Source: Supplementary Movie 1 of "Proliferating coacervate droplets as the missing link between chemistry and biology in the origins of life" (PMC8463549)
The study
A cell-free chemistry study on the origins of life. The authors synthesised Mpre, a disulfide-linked precursor of a cysteine thioester carrying a benzyl mercaptan leaving group. The reductant DTT splits Mpre into two monomers, which are designed to link into short peptides in plain water. They test what this reaction produces in solution over time.

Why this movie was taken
To follow the solution directly under the microscope after Mpre and DTT are added, alongside turbidity measurements. There are no cells, no genotype and no fluorescent marker. It is a single greyscale panel in differential interference contrast (DIC), where shading reflects optical differences across the sample, not a dye. For microscopy, solution was placed on glass under a cover glass with a spacer. Concentrations for this movie are not stated. The printed clock runs from 0 to 23.083 h, although the caption says 12 h; playback is 4320 times real speed. Scale bar 50 µm.

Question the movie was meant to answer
Does the appearance of the solution change after Mpre and DTT are mixed, and if so when, where and how?

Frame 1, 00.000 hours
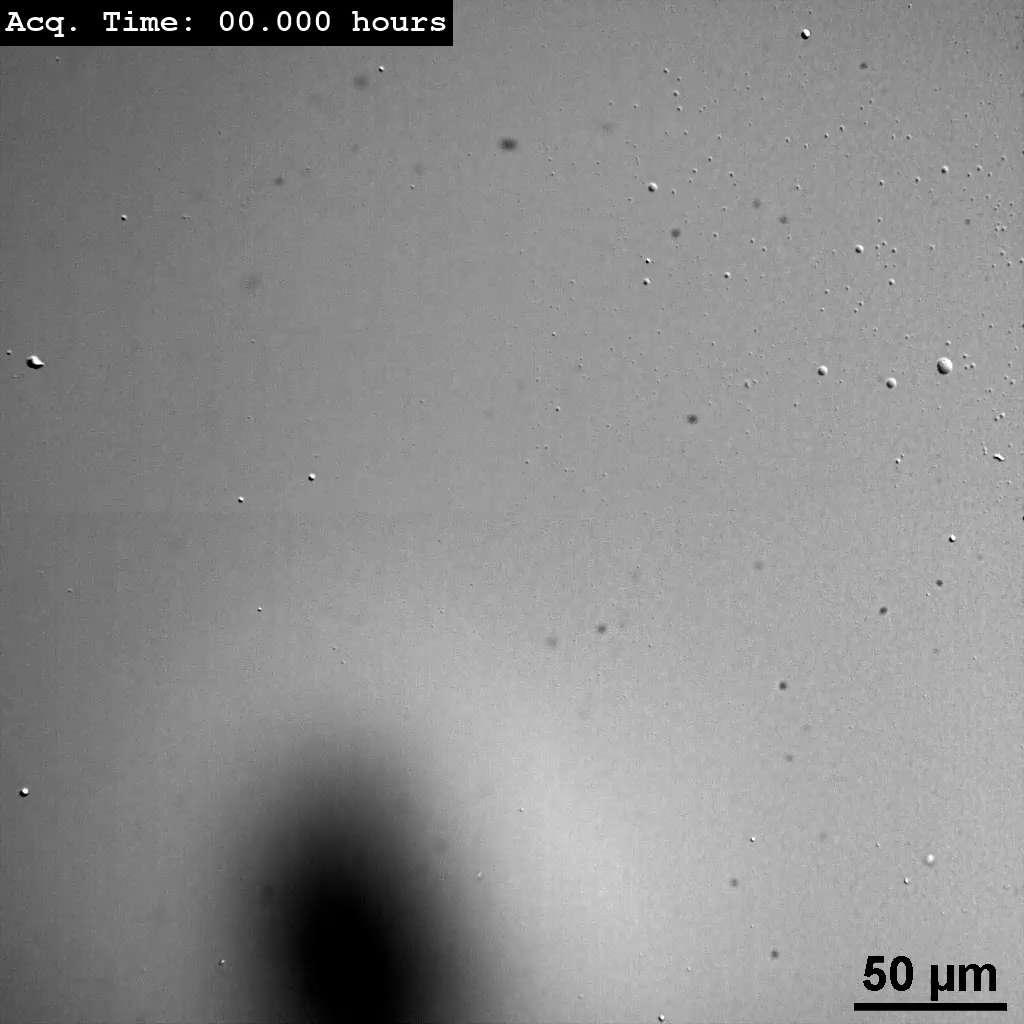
The system is a cell-free reaction in water, held between glass and a cover glass. Its fuel is Mpre, two cysteine thioesters joined by a disulfide. DTT should reduce that disulfide and free monomers that carry a thiol and an amine at one end and a benzyl mercaptan thioester at the other. In native chemical ligation, known from other work, a cysteine thiol attacks a neighbour's thioester, benzyl mercaptan leaves, and the acyl group shifts from sulfur to nitrogen, making a peptide bond. Repeating this should lengthen the chains and release benzyl mercaptan, a poorly water-soluble aromatic thiol. The movie asks whether this chemistry visibly changes the solution.

At clock zero most of the solution is still optically uniform, so no abundant separate phase is visible. It is not empty, though: scattered small bodies, mostly a micrometre or two across and the largest about 5 µm, cluster toward one side. The rounder ones could be early liquid droplets, bubbles or oily thiol; the few irregular ones are more likely undissolved solid or debris. DIC cannot identify their chemistry, and one frame cannot show whether the reaction made them. The broad dark patch is probably an out-of-focus object, so I do not read it as product.

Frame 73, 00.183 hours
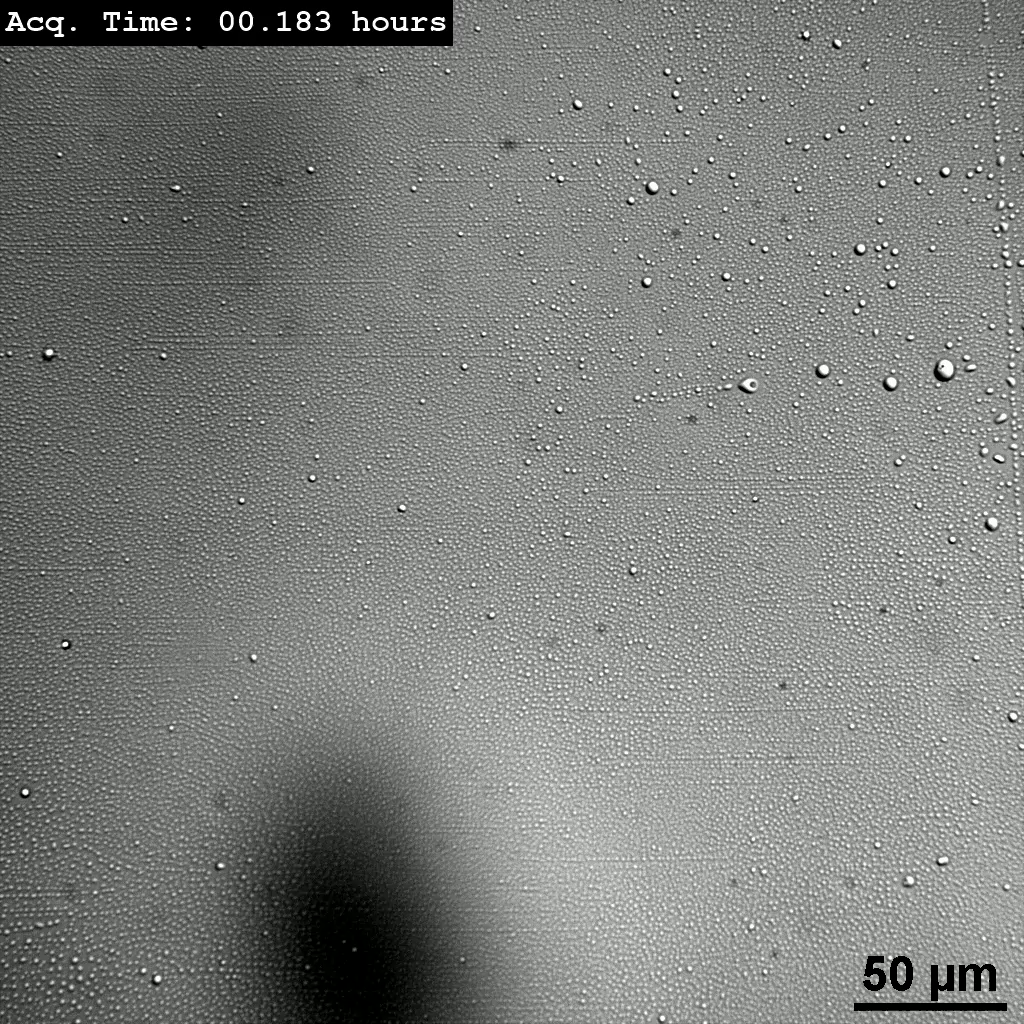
The solution has separated into two phases within minutes. A faint grain already covered the field about a minute in, at the spots where separate bodies stood out by 0.083 h, and now a dense carpet of roughly 1-2 µm bodies fills the field. Such rapid, widespread onset suggests that a product has passed its solubility limit. DTT cleavage and ligation could supply either short peptides or released benzyl mercaptan oil, and DIC cannot say which dominates.

The bodies behave like liquid: most are rounded, and near the right edge two touching bodies that were separate at 0.150 h have become one oval, a fusion seen before and after. The irregular body just below them stays elongated, about 4 by 3 µm, so it may still be solid. The one on the left looks rounder, but it has also moved, so it may only have turned. Most of the carpet is in focus together, and some droplets line up in straight rows, probably because they form or lodge on scratches in the glass. Several original droplets stayed in place and enlarged, which fits uptake of new material or merging. A few larger bodies newly came into view, perhaps by settling from the solution above.

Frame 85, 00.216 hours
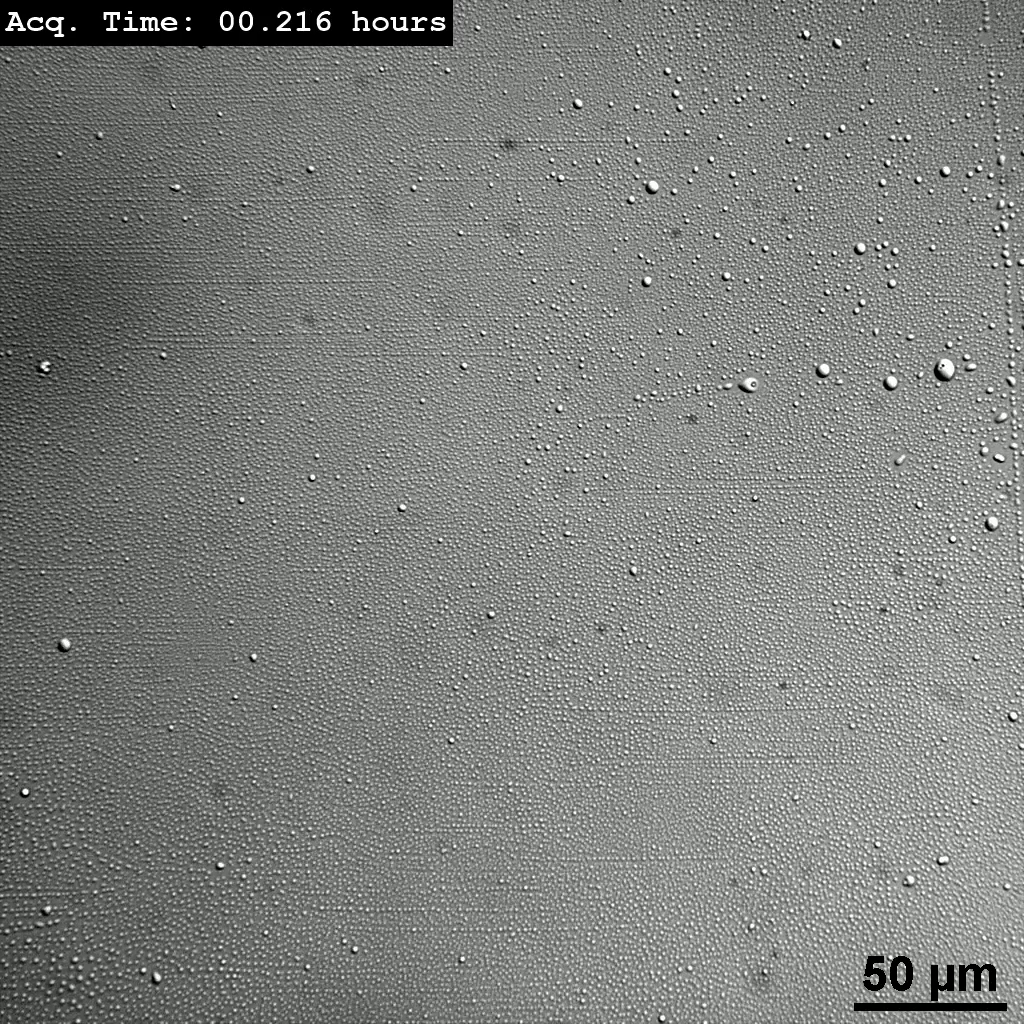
The second phase is now mostly holding as droplets resting on the glass, with little overall coarsening in these two minutes. Almost every recognisable droplet and row keeps its position, and the carpet droplets remain separate, closely spaced and 1-2 µm across. The broad dark patch is gone from the lower left after staying put for eleven minutes. The faint shadow now at the left edge is not clearly the same object, because a separate shadow already lay in the upper left at 0.183 h. Something therefore drifts in the liquid above while the carpet stays put, which supports the idea that the droplets are pinned to the surface.

Droplets are also landing and joining. One isolated droplet toward the lower left went from an out-of-focus ring of about 3 µm to a shaded droplet of about 4 µm, so it probably landed and spread on the glass. On the right, two touching droplets became one elongated body, a fusion caught before and after, though it has not rounded up. Another body on the left shifted and looks notched; it has moved since the start, so it is probably loose and turning. None of this identifies the product.

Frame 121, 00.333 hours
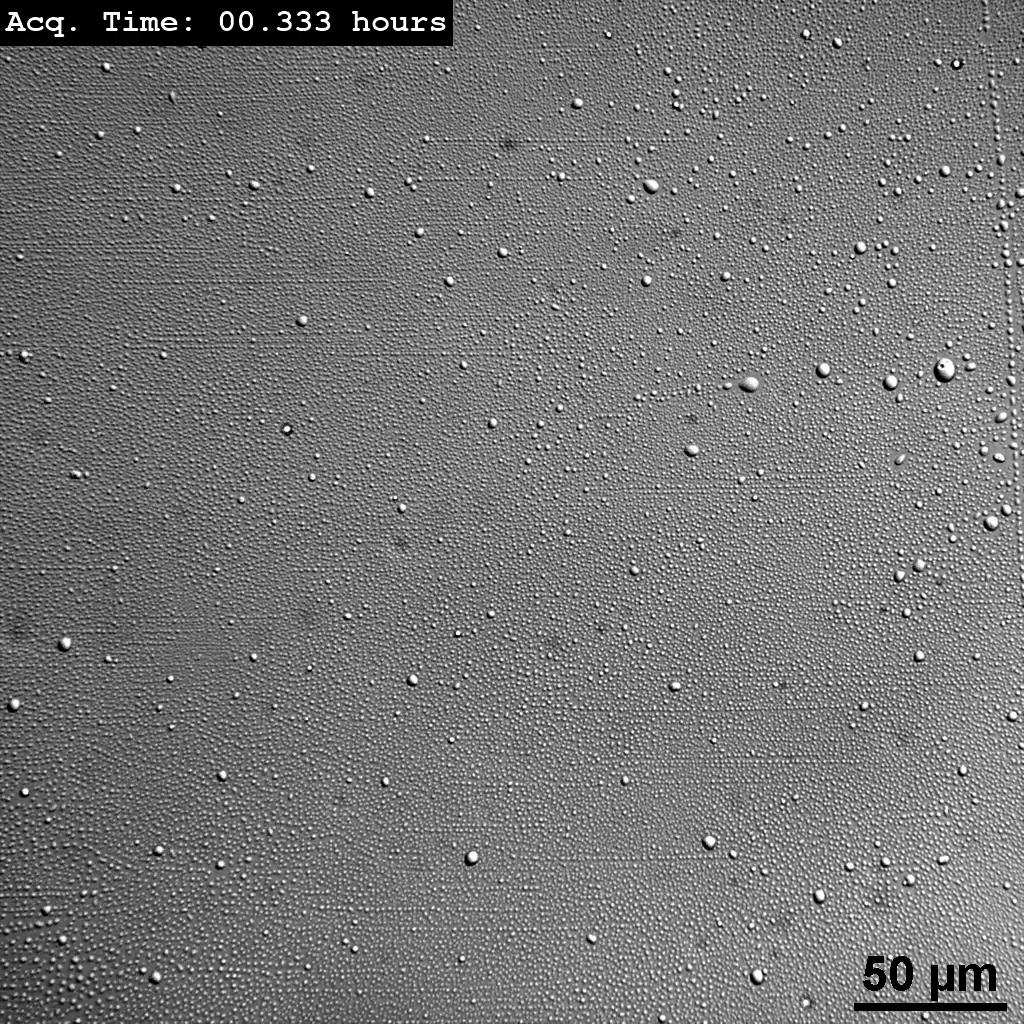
Liquid droplets are now arriving from the solution and joining the layer on the glass, while the carpet itself barely coarsens. Over seven minutes, dozens of 2-5 µm droplets have appeared across the field, most already near full size, where only carpet droplets had been. They probably grew by merging in the liquid above and then settled. One near the lower centre first appeared as a dark-centred ring, then became a solid, shaded droplet at the same place, which fits landing and wetting the glass.

Most droplets stay where they land. The notched body on the left is an exception: it is gone from its old spot, and a body now sits about 8 µm away. It has shifted between almost all views since the start, so it is probably held only loosely to the glass. The ringed droplet left of the largest one has become a smooth oval, consistent with fusion finishing or an inclusion being lost. Continued arrival shows that phase-separated material remains suspended, but not whether new product is still forming.

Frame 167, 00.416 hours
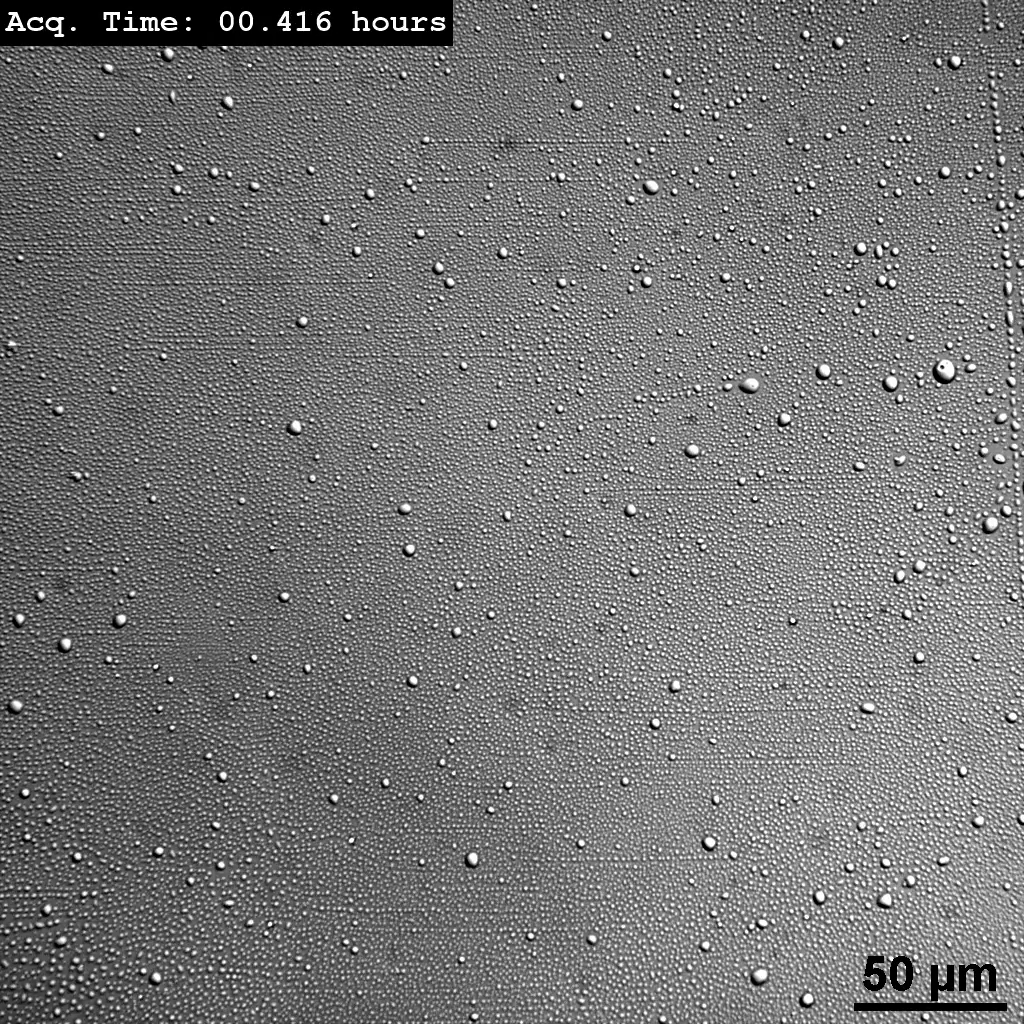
Droplets are still settling from the solution above, and this interval ties that process to individual droplets. Toward the lower right, a soft shadow at 0.333 h was replaced by 0.350 h by a sharp droplet about 4-5 µm across in nearly the same place, and another shadow by the left edge gave way to a droplet. Such small shadows are therefore probably suspended, out-of-focus droplets. The broad dark patch seen earlier was far larger and was never seen landing, so this gives no reason to read it as product.

Two dark-centred rings, one left of centre and one at the upper right, also became solid, shaded droplets, matching the landing seen before. Pinned droplets can still take up arrivals: one in the lower right abruptly became larger and oval by 0.350 h, then held that shape. This suggests merging followed by slow relaxation or an edge pinned to the glass. The fine carpet barely changes, so delivery and local merging outpace its general growth.

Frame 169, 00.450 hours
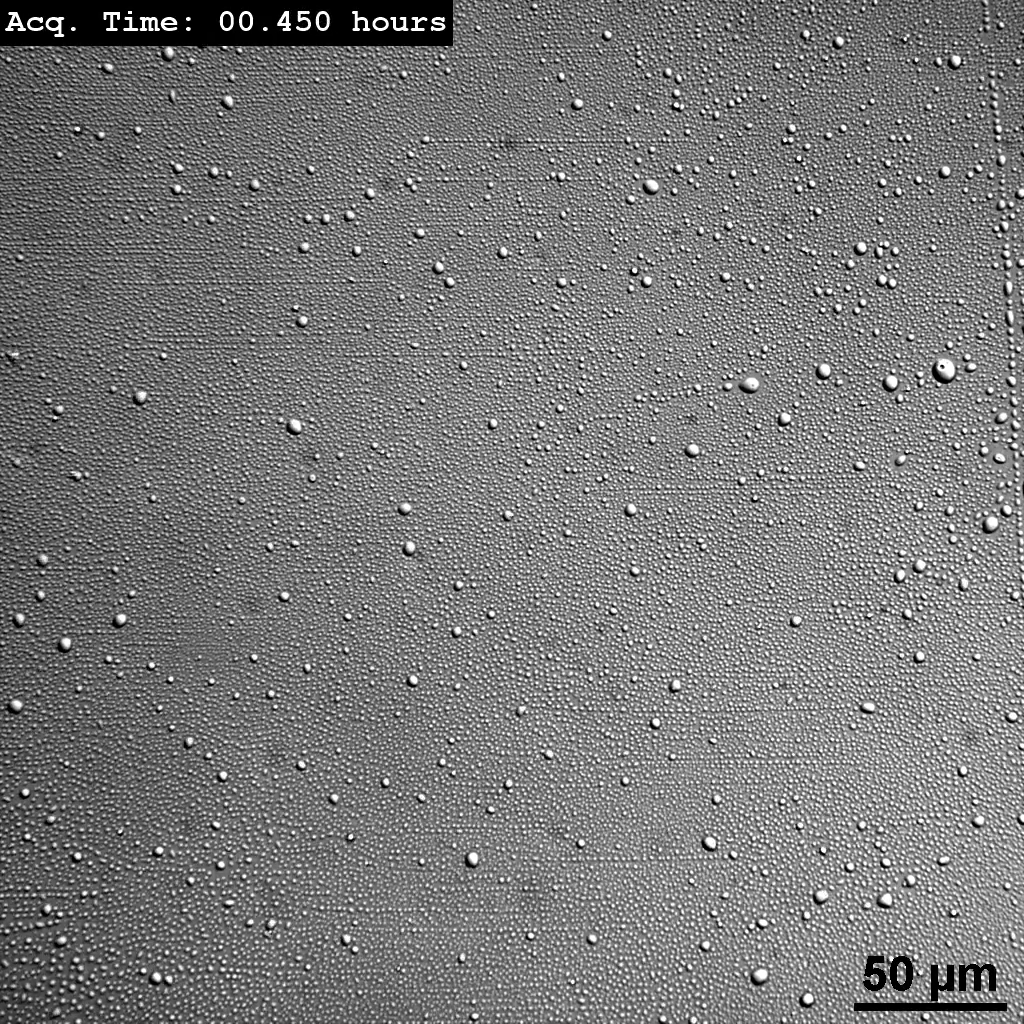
Suspended droplets keep settling onto the glass, at roughly one every few seconds across the field. In these two minutes about forty droplets, mostly 2-4 µm, have appeared where only carpet lay before, including a 4 µm one left of centre. Right of centre, a small dark-centred ring has become a solid droplet in nearly the same place, and in the lower right a droplet sits close to where a soft shadow was, both matching earlier landings. Shadows elsewhere suggest the supply is not exhausted.

Near the bottom left, a newcomer sits beside an established droplet about 4 µm away, centre to centre, yet the two remain distinct. Closeness therefore does not guarantee quick fusion, probably because both are pinned to the glass. Two other droplets toward the lower left enlarged abruptly, probably by taking in arrivals. The carpet shows no clear coarsening, so surface growth still depends mainly on delivery, and whether the reaction continues remains open.

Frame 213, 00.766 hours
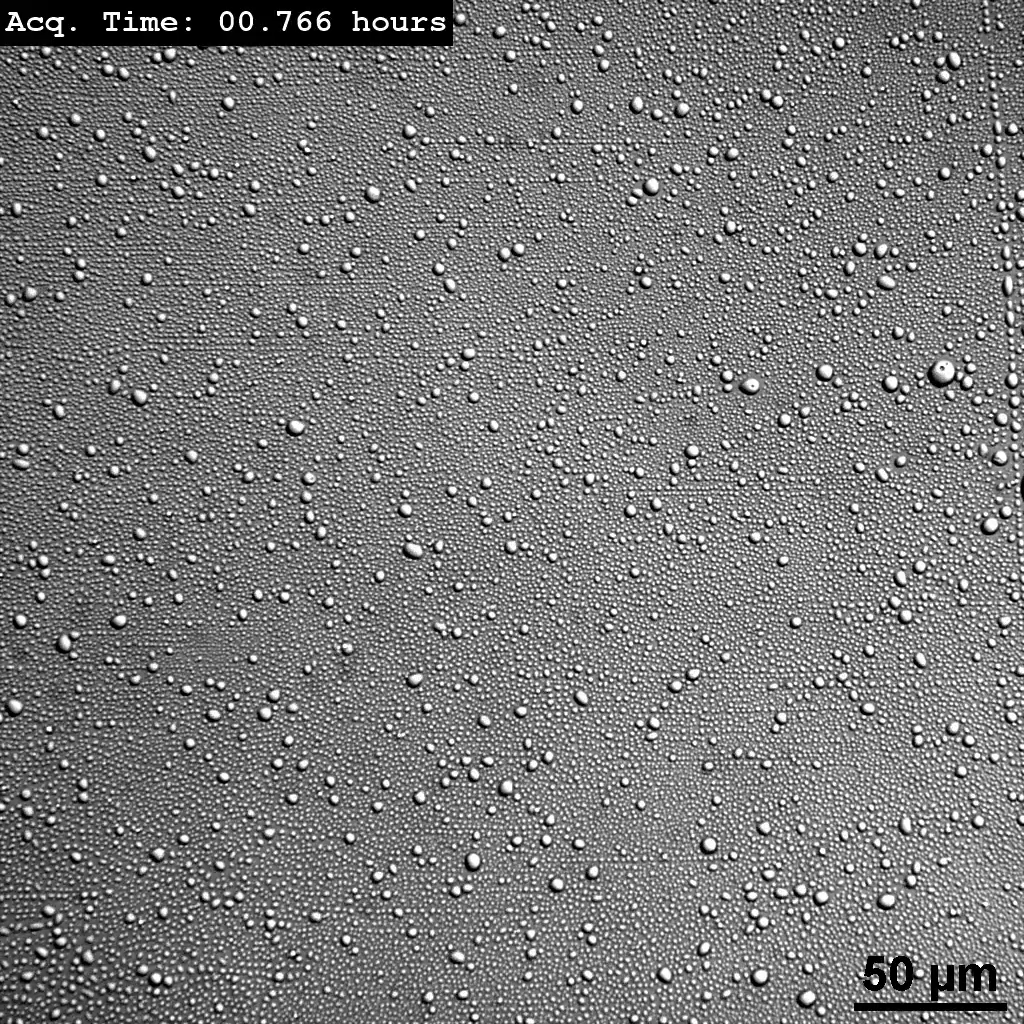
The suspended droplet phase keeps raining onto the glass, and over these 19 minutes the droplets larger than the carpet have slightly more than doubled in number, now dotting almost the whole field. Abrupt arrivals run at roughly 15-22 a minute throughout, about twice the rate before 0.4 h, so delivery has sped up and then held steady.

Crowding on the glass is producing more fusion. On the right, two close pairs have each given way to a single oval droplet, and left of centre a round droplet has become a larger oval after a newcomer arrived beside it. The largest droplet has also widened, from about 7 to 9 µm. Near the right edge, the irregular body from the start now lies in a larger droplet with an angular line still visible inside, so it is probably a solid particle wetted by the liquid. Yet the close pair near the bottom left still remains distinct, so pinning can hold neighbours apart for many minutes. Between these droplets the fine carpet persists, though droplets per unit area have fallen by about a tenth. Settling of existing material could explain all this without new product.

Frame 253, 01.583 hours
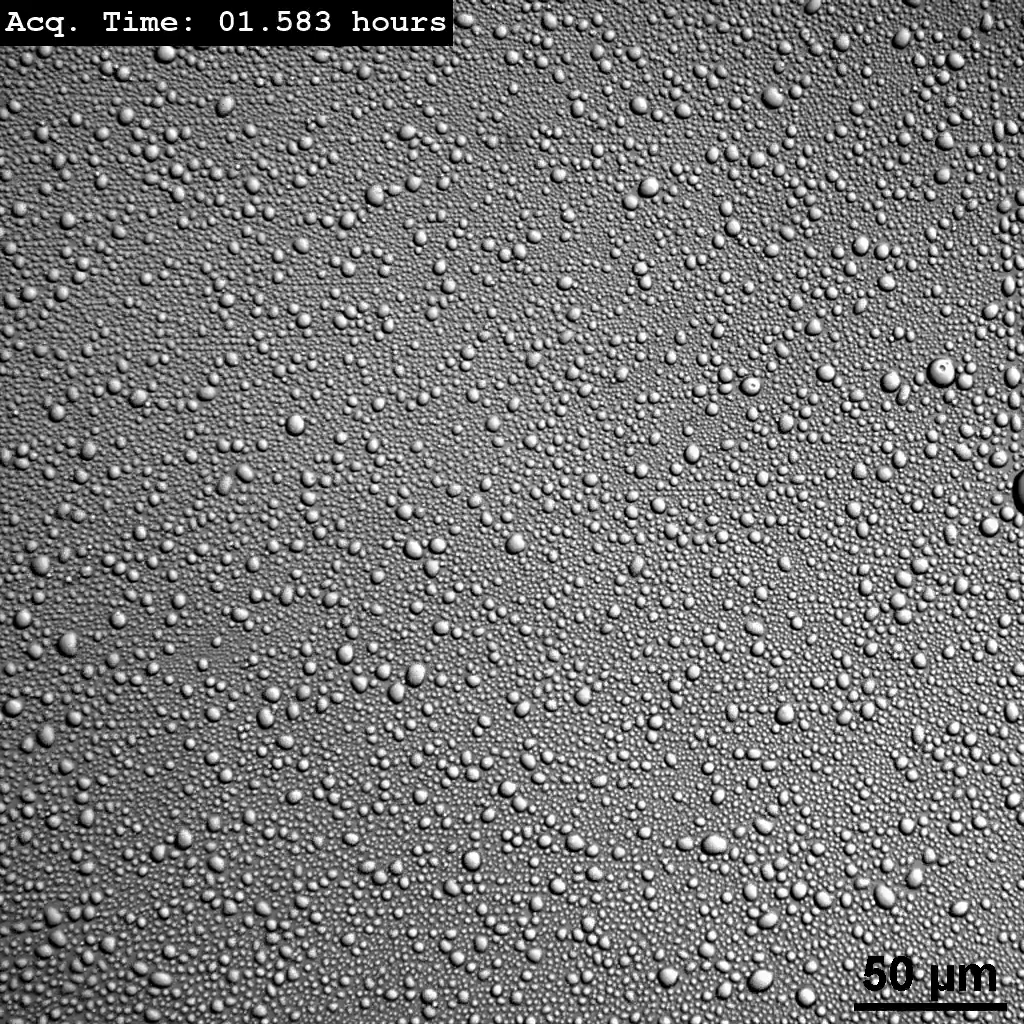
The droplet phase keeps building up on the glass, but fusion is taking over from settling. Over 49 minutes the larger droplets have about doubled in number again and fill most former gaps. Abrupt arrivals slowed from roughly 20 a minute to about 5, so the suspended supply is probably running down, although a few soft-edged droplets just above the focal plane may still be landing.

The fine carpet is now clearly coarsening. Droplets of all sizes fell from about 29 to 19 per 100 µm², and the spacing between neighbours widened, so small droplets are being lost to one another, to arrivals or by slow dissolution.

Crowding brings more neighbours together. Close pairs near the top right and in the centre have each been replaced by one larger droplet. The bottom-left pair that had long stayed distinct was a single oval by 1.083 h, so pinning delayed its probable fusion rather than preventing it. In the lower right, another droplet became wide and oval between 1.416 and 1.583 h. The 9 µm droplet scarcely grew, but one droplet cannot rule out ripening, in which large droplets grow as small ones dissolve. The dark body enlarging at the right edge may be an air bubble.

